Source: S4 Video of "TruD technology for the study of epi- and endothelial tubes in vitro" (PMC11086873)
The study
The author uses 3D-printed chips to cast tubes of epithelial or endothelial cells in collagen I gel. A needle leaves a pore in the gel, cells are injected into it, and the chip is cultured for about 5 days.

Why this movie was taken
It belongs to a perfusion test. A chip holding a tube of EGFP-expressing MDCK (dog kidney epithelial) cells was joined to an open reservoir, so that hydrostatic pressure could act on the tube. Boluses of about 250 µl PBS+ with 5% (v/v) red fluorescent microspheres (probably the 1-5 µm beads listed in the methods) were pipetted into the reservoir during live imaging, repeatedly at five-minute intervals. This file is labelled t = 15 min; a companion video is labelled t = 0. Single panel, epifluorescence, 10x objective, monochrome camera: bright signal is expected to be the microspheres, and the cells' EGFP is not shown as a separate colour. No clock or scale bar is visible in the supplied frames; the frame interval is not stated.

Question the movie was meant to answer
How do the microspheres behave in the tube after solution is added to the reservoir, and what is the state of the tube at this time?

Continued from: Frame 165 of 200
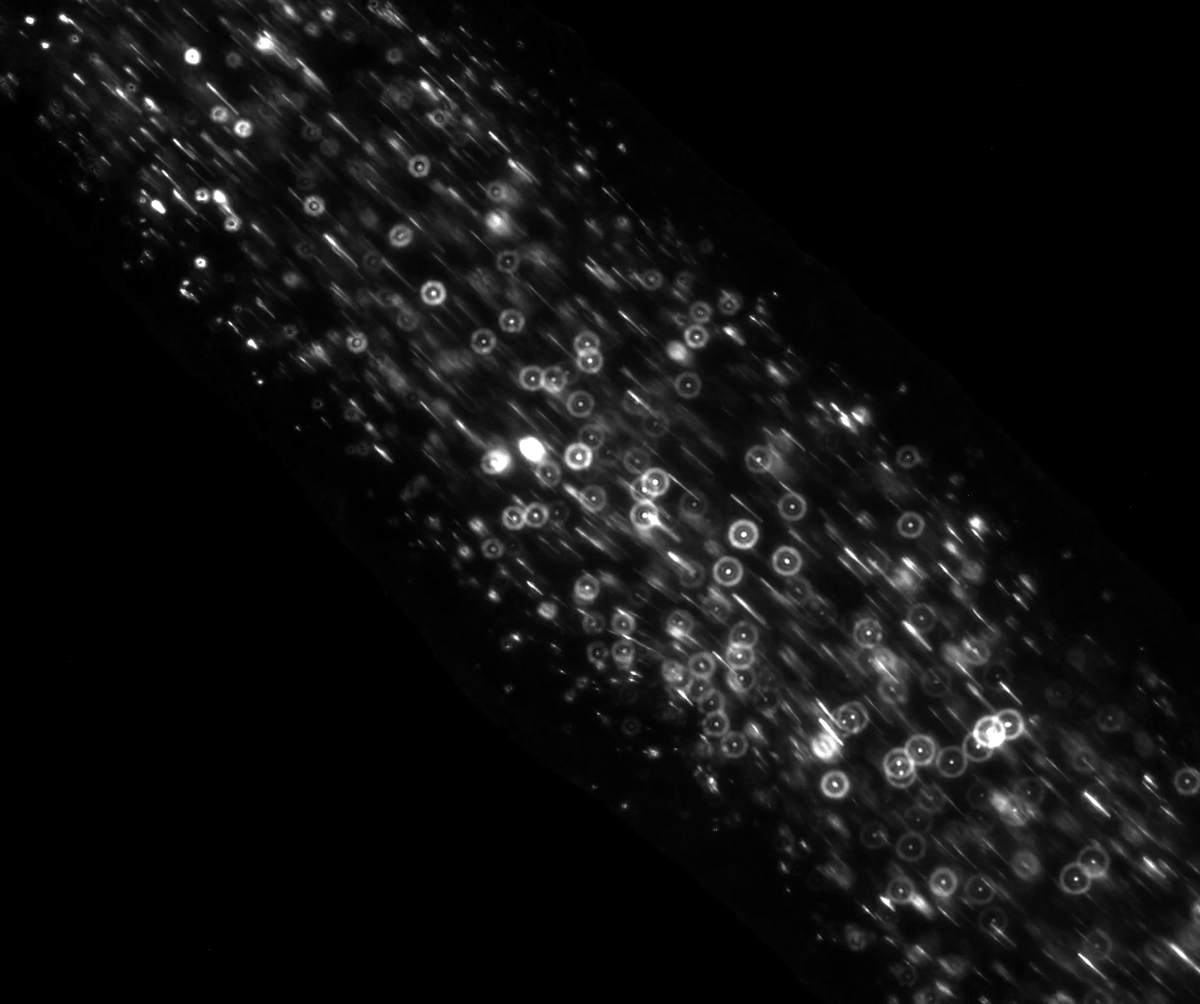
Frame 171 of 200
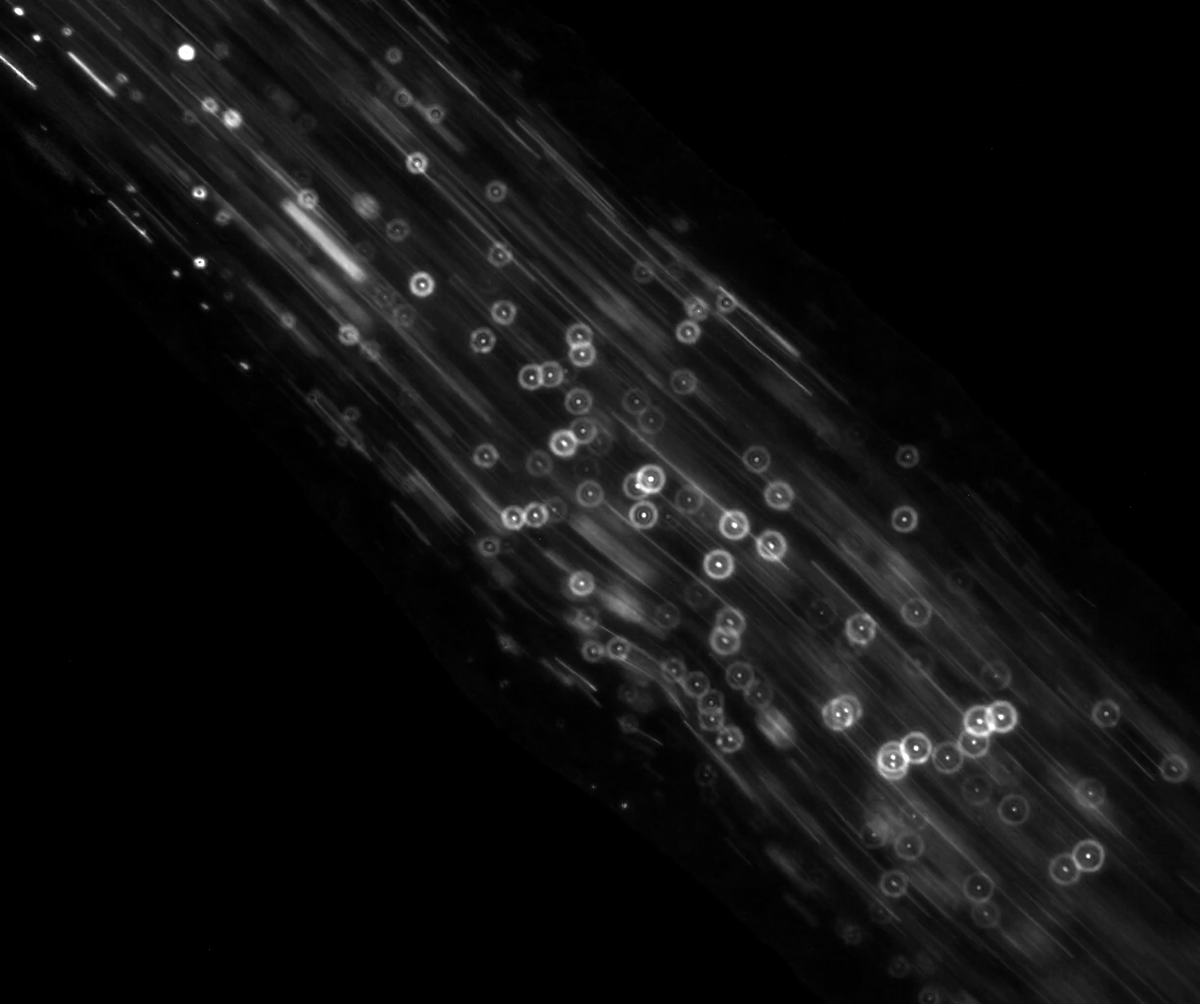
The epithelial lumen coasts, nearly stalls and is then driven hard again, so the braking in my last note led into a brief trough rather than a drained reservoir. The blurred cluster advances steadily at first, then takes about half its usual step, while many beads appear as bright dots with faint tails. The cluster's own tail points ahead of it, suggesting that flow restarted late in that exposure.

In the next frame the cluster becomes a long streak, roughly seven times its earlier step, and its following streak continues end to end toward the sharp-focus end. This surge is therefore forward flow, consistent with a sudden pressure rise such as pipetting. The core looks emptier only because fast beads spread their light thinly.

Near-wall beads advance only slightly, the long-standing pair holds, and streaks still bend along the uneven wall. The lining shows neither lateral wall shift nor gross bead leak under this abrupt load.

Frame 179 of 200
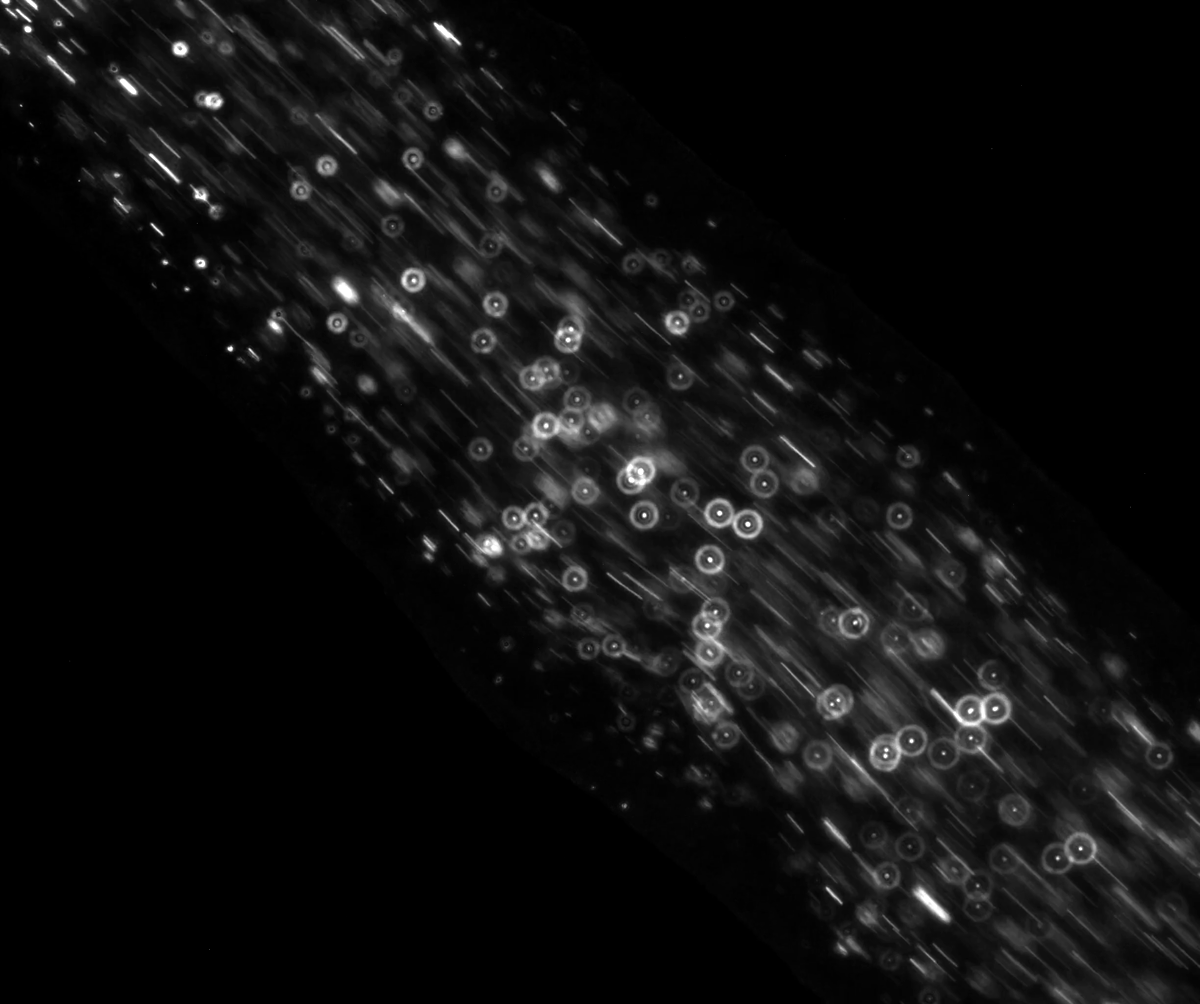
The epithelial lumen's surge proves brief: forward flow decays quickly at first, then more gradually, without a visible stop or reversal. The cluster's first step is large, but its steps appear to shrink by more than half before it leaves toward the sharp-focus end. A second bright, blurred body then loses roughly another third, as long streaks across the tube shorten to dashes. This front-loaded decline resembles a pressure pulse relaxing through reservoir levels or elastic gel and tubing. It fits a pipetting impulse better than a lasting rise in head, but the source remains unseen.

Near-wall beads still creep forward individually. One trailing bead now overlaps the bead ahead of it, and another closes on its leader, suggesting different contact with the lining or different heights. Blurred bodies and ringed beads crowd past the fixed pair by the uneven wall without dislodging it; whether any will stick is unknown. The wall shows no lateral shift and the collagen no visible bead entry, so the lining apparently withstood the pulse.

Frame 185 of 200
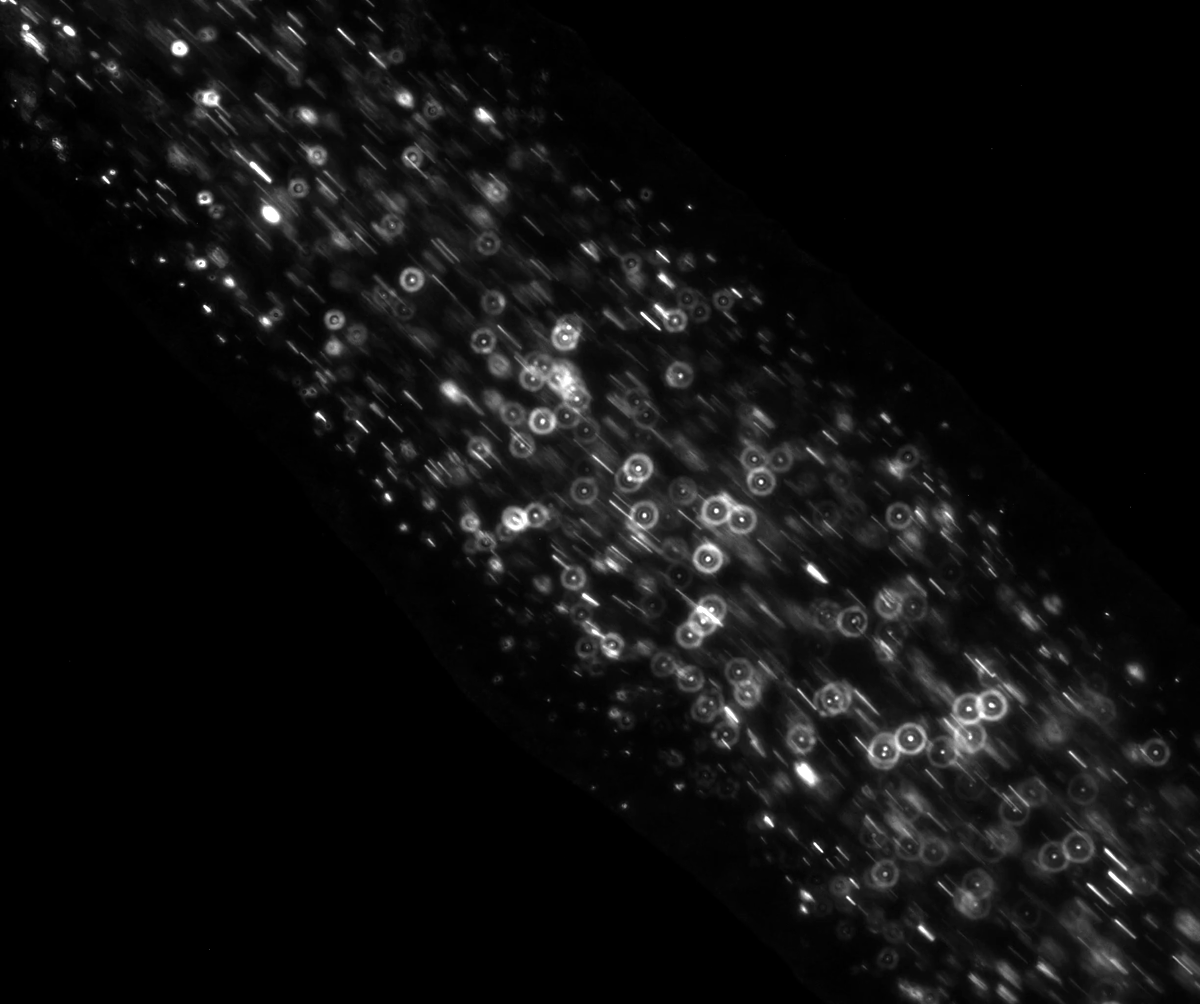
The epithelial lumen keeps losing flow, but the decline is levelling off above zero, which supports the relaxing pressure pulse of my last note. Two bright, blurred bodies in different parts of the tube can be followed toward the sharp-focus end. Both take steps roughly a third shorter by the end, with little further loss over the last three frames. Bead streaks contract to dashes, lengthen slightly, then shorten again, so a small pressure ripple probably rides on the decline. A modest head therefore still drives forward flow.

Near the lining, the trailing bead that was closing on its leader has drawn alongside and is edging past it, while the leader barely creeps. Another slow bead now slightly overlaps the one ahead. These differences again suggest bead-by-bead contact with the epithelium.

The fixed pair by the uneven wall still holds while the beads crowding around it rearrange. A bright body now overlaps one member, and whether it will stick is unknown. The wall shows no lateral shift, and no beads visibly enter the collagen.

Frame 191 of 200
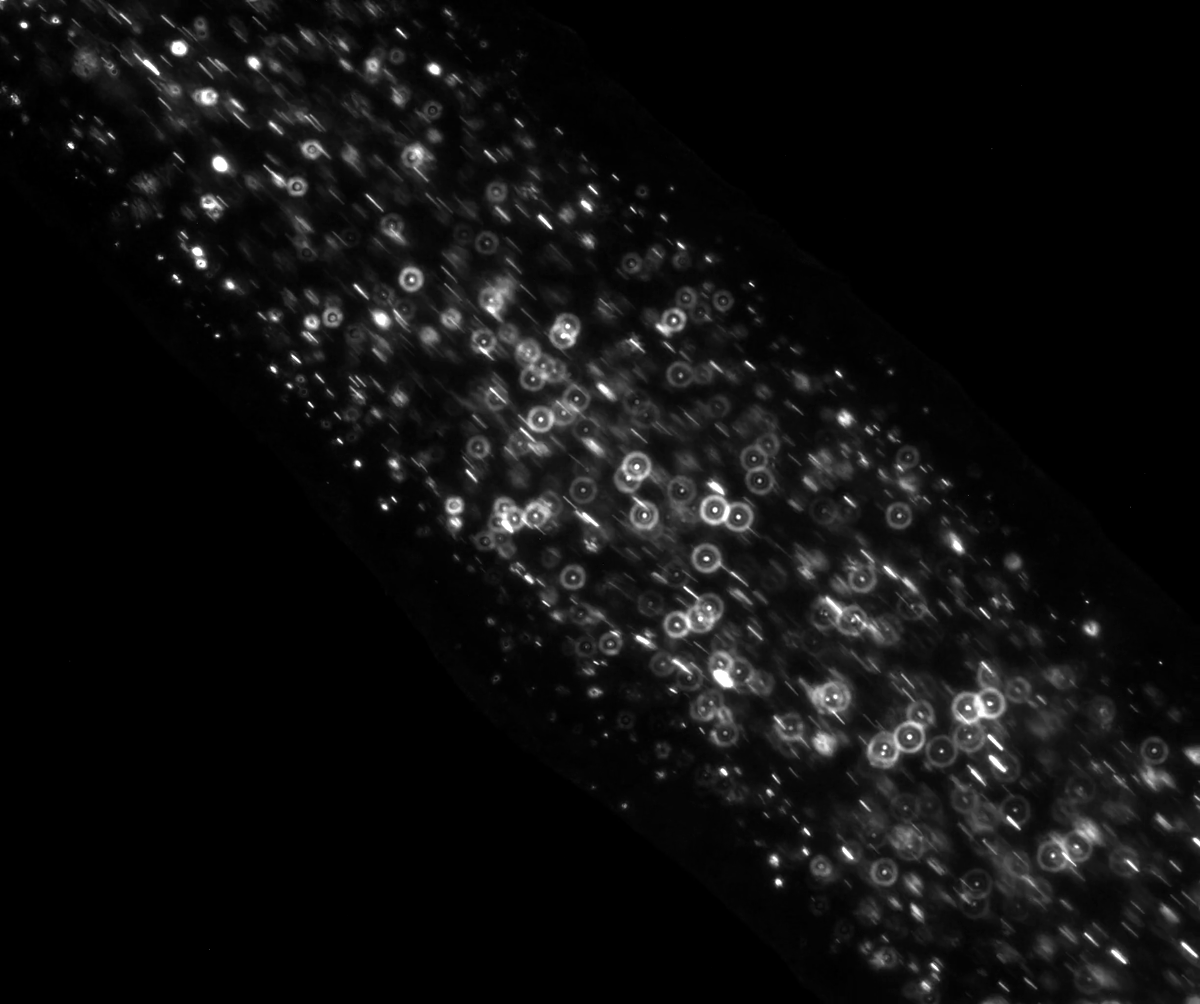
The epithelial lumen carries a slow forward flow with a ripple on it rather than isolated pulses. Bead streaks lengthen, relax, lengthen once more, then contract to short dashes and dots, while fixed beads keep similar brightness. A bright body near the uneven wall takes larger, then smaller, then larger steps toward the sharp-focus end, without any reversal. The ripple recurs about every two to three frames, the rhythm of the to-and-fro sloshing that opened the movie, so the same oscillation probably persists but now only speeds and slows a steady forward head. That regularity makes pipetting an unlikely cause; its source is unseen.

Another bright body crosses a touching pair of beads in the tube interior and leaves both in place, so it probably rides above them. Near the lining, one bead slides over a fixed neighbour and emerges ahead, while another creeps away from the two beads it had been touching.

The bright body overlapping the fixed pair by the uneven wall did not visibly dislodge it, and that crowd now resolves into separate rings. The wall shows no lateral shift, and no beads visibly enter the collagen.

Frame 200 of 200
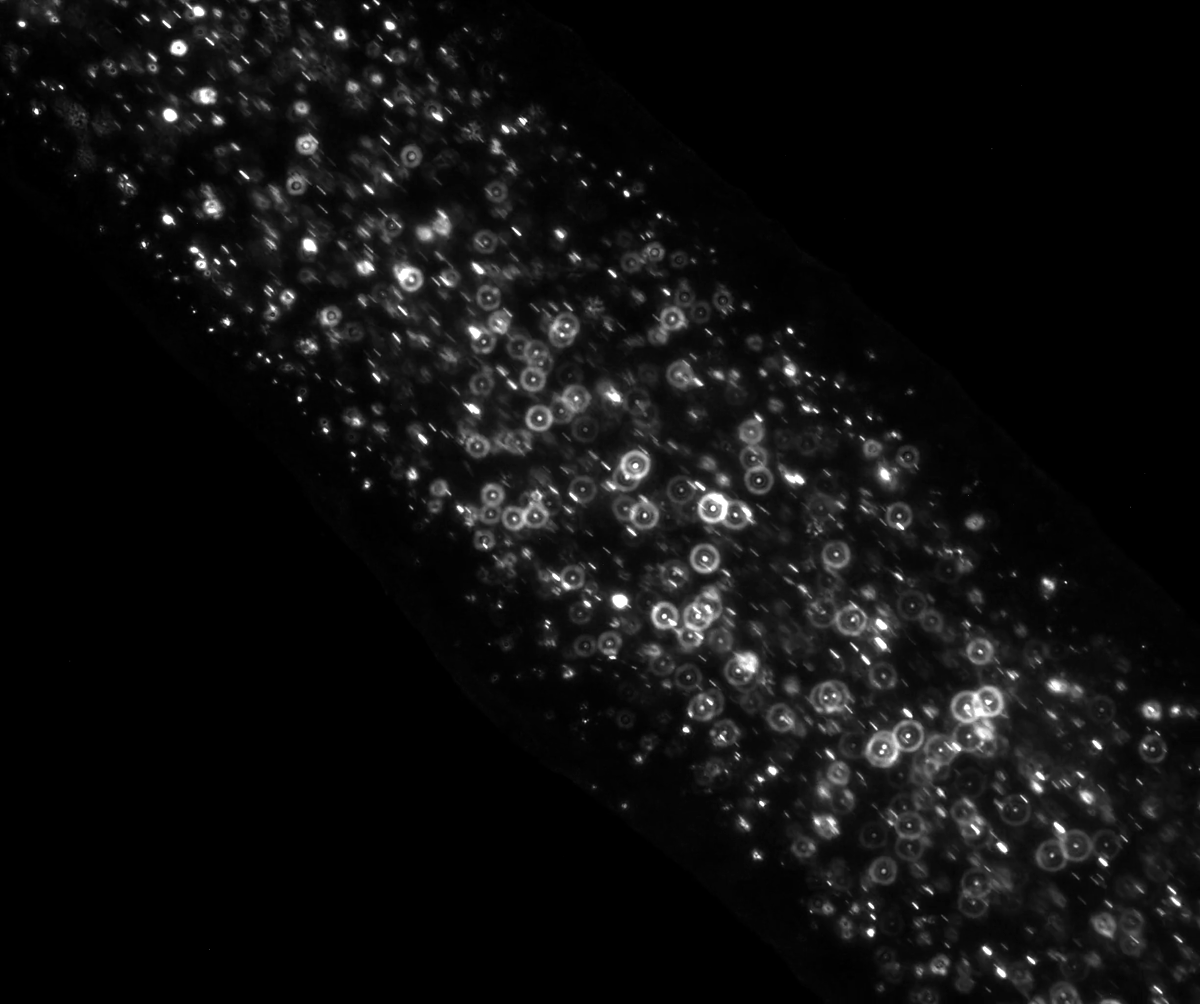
The epithelial lumen ends in slow forward flow that still ripples. Three pulses come three frames apart, the last one weakest: bead streaks lengthen and contract with each, while fixed beads stay similarly bright. The mean step is about a quarter smaller than in the previous interval, so the driving head has probably fallen again beneath the same regular oscillation. The bright body followed earlier keeps moving toward the sharp-focus end without reversal, and its last step is much smaller. Unlike the opening, when a similar oscillation turned the beads back, the forward head is now large enough to keep them advancing.

That body passes alongside a small group of near-wall beads without sweeping them away. One bead creeps clear of a touching, bright fixed pair, then almost stalls as flow weakens, so its motion follows the lumen's flow. The pair by the uneven wall also holds.

The movie ends with the tube open, slowly perfused and more crowded with beads than at the start. No beads visibly enter the collagen: the lining contained the beads throughout, although cell health, junctions and solute tightness remain untested.

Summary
The system is a lumen in collagen I gel, presumably lined by MDCK epithelium, whose cells are not resolved; only a faint tube outline shows once brightened. Reservoir pressure drives fluid along it, and viscous drag slows fluid near the lining. No clock or frame interval is given, so times are frame numbers.

From frame 1 to about 52 the fluid sloshed to and fro about every three frames, in shrinking strokes, with a small net drift toward the sharp-focus end. A forward kick (53) was followed by a backward run (55-59); strong one-way flow began at about 60. Bead signal then nearly doubled, from 8.6 to about 16 grey levels by frame 158, while fixed beads did not brighten to match, so fresh bead suspension was entering. Flow stayed forward but dipped briefly (85, 88), weakened in steps (117-128), surged (129-152), faded (155-169), nearly stalled (169) and surged again (170). It then decayed to slow flow at 200, with a ripple at the opening rhythm.

Near-wall beads crept, rolled or slipped past one another, while some stayed almost in place. The lumen remained open, with no visible spread of beads into the gel.

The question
Largely answered for bead behaviour. Microspheres first oscillate almost in place, then travel through the open tube, fast in the interior and slow near the lining, and a minority stay attached. Frames 1-7 show beads returning to their places; 55-59 the backward run; 113, 152 and 171 long streaks; 161-163 direction. The tube is patent and grossly bead-tight.

The kick, recoil, surge and rising bead load fit a new bolus near frames 53-63, but none is seen entering, and neither pressure nor absolute speed can be measured. In the companion t = 0 movie the tube starts without visible beads; they appear from about frame 48, flow the same way, run backward from about 169 to 195 and turn forward again. No bead stays in place through its last 30 frames, whereas here many are held from the start. Attached beads therefore accumulated between the two recordings. Cell health, junctions and solute tightness are untested.

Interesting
1. The lining holds beads selectively. A pair beside the uneven wall persists from frame 1 to 200, creeping only about a quarter of a ring, while others slip past. This could reflect apical glycocalyx, debris, exposed matrix or bead-to-bead contact. Retention is clear; its cause is unknown. Test with coated and inert beads, stepped shear, and staining for cells, mucins and collagen.

2. The tube may narrow slightly once flow starts. The faint outline becomes about 1-2% narrower, mostly between frames 60 and 140, and beads lodged near one edge move inward by up to about a third of a ring; fixed beads elsewhere shift in other directions. This qualifies my "no wall shift". Pressure falling inside the lumen, gel relaxation or epithelial contraction could explain it (MDCK layers in hollow tubes do generate contractile stress [PMC6398478]), and a small focus change or video compression cannot be excluded. Test by tracking EGFP-labelled cells and beads embedded in the gel alongside recorded pressure.

3. The uneven wall bends streaks, as it also does at t = 0, and a few sharp specks stay near its edge throughout. These specks lie inside the tube outline, so they do not show escape into the gel; they are probably lodged on or in the wall. The bend could be a cell mound or a casting defect. Test with confocal sections, ZO-1 and actin staining, and fluorescent dextran.

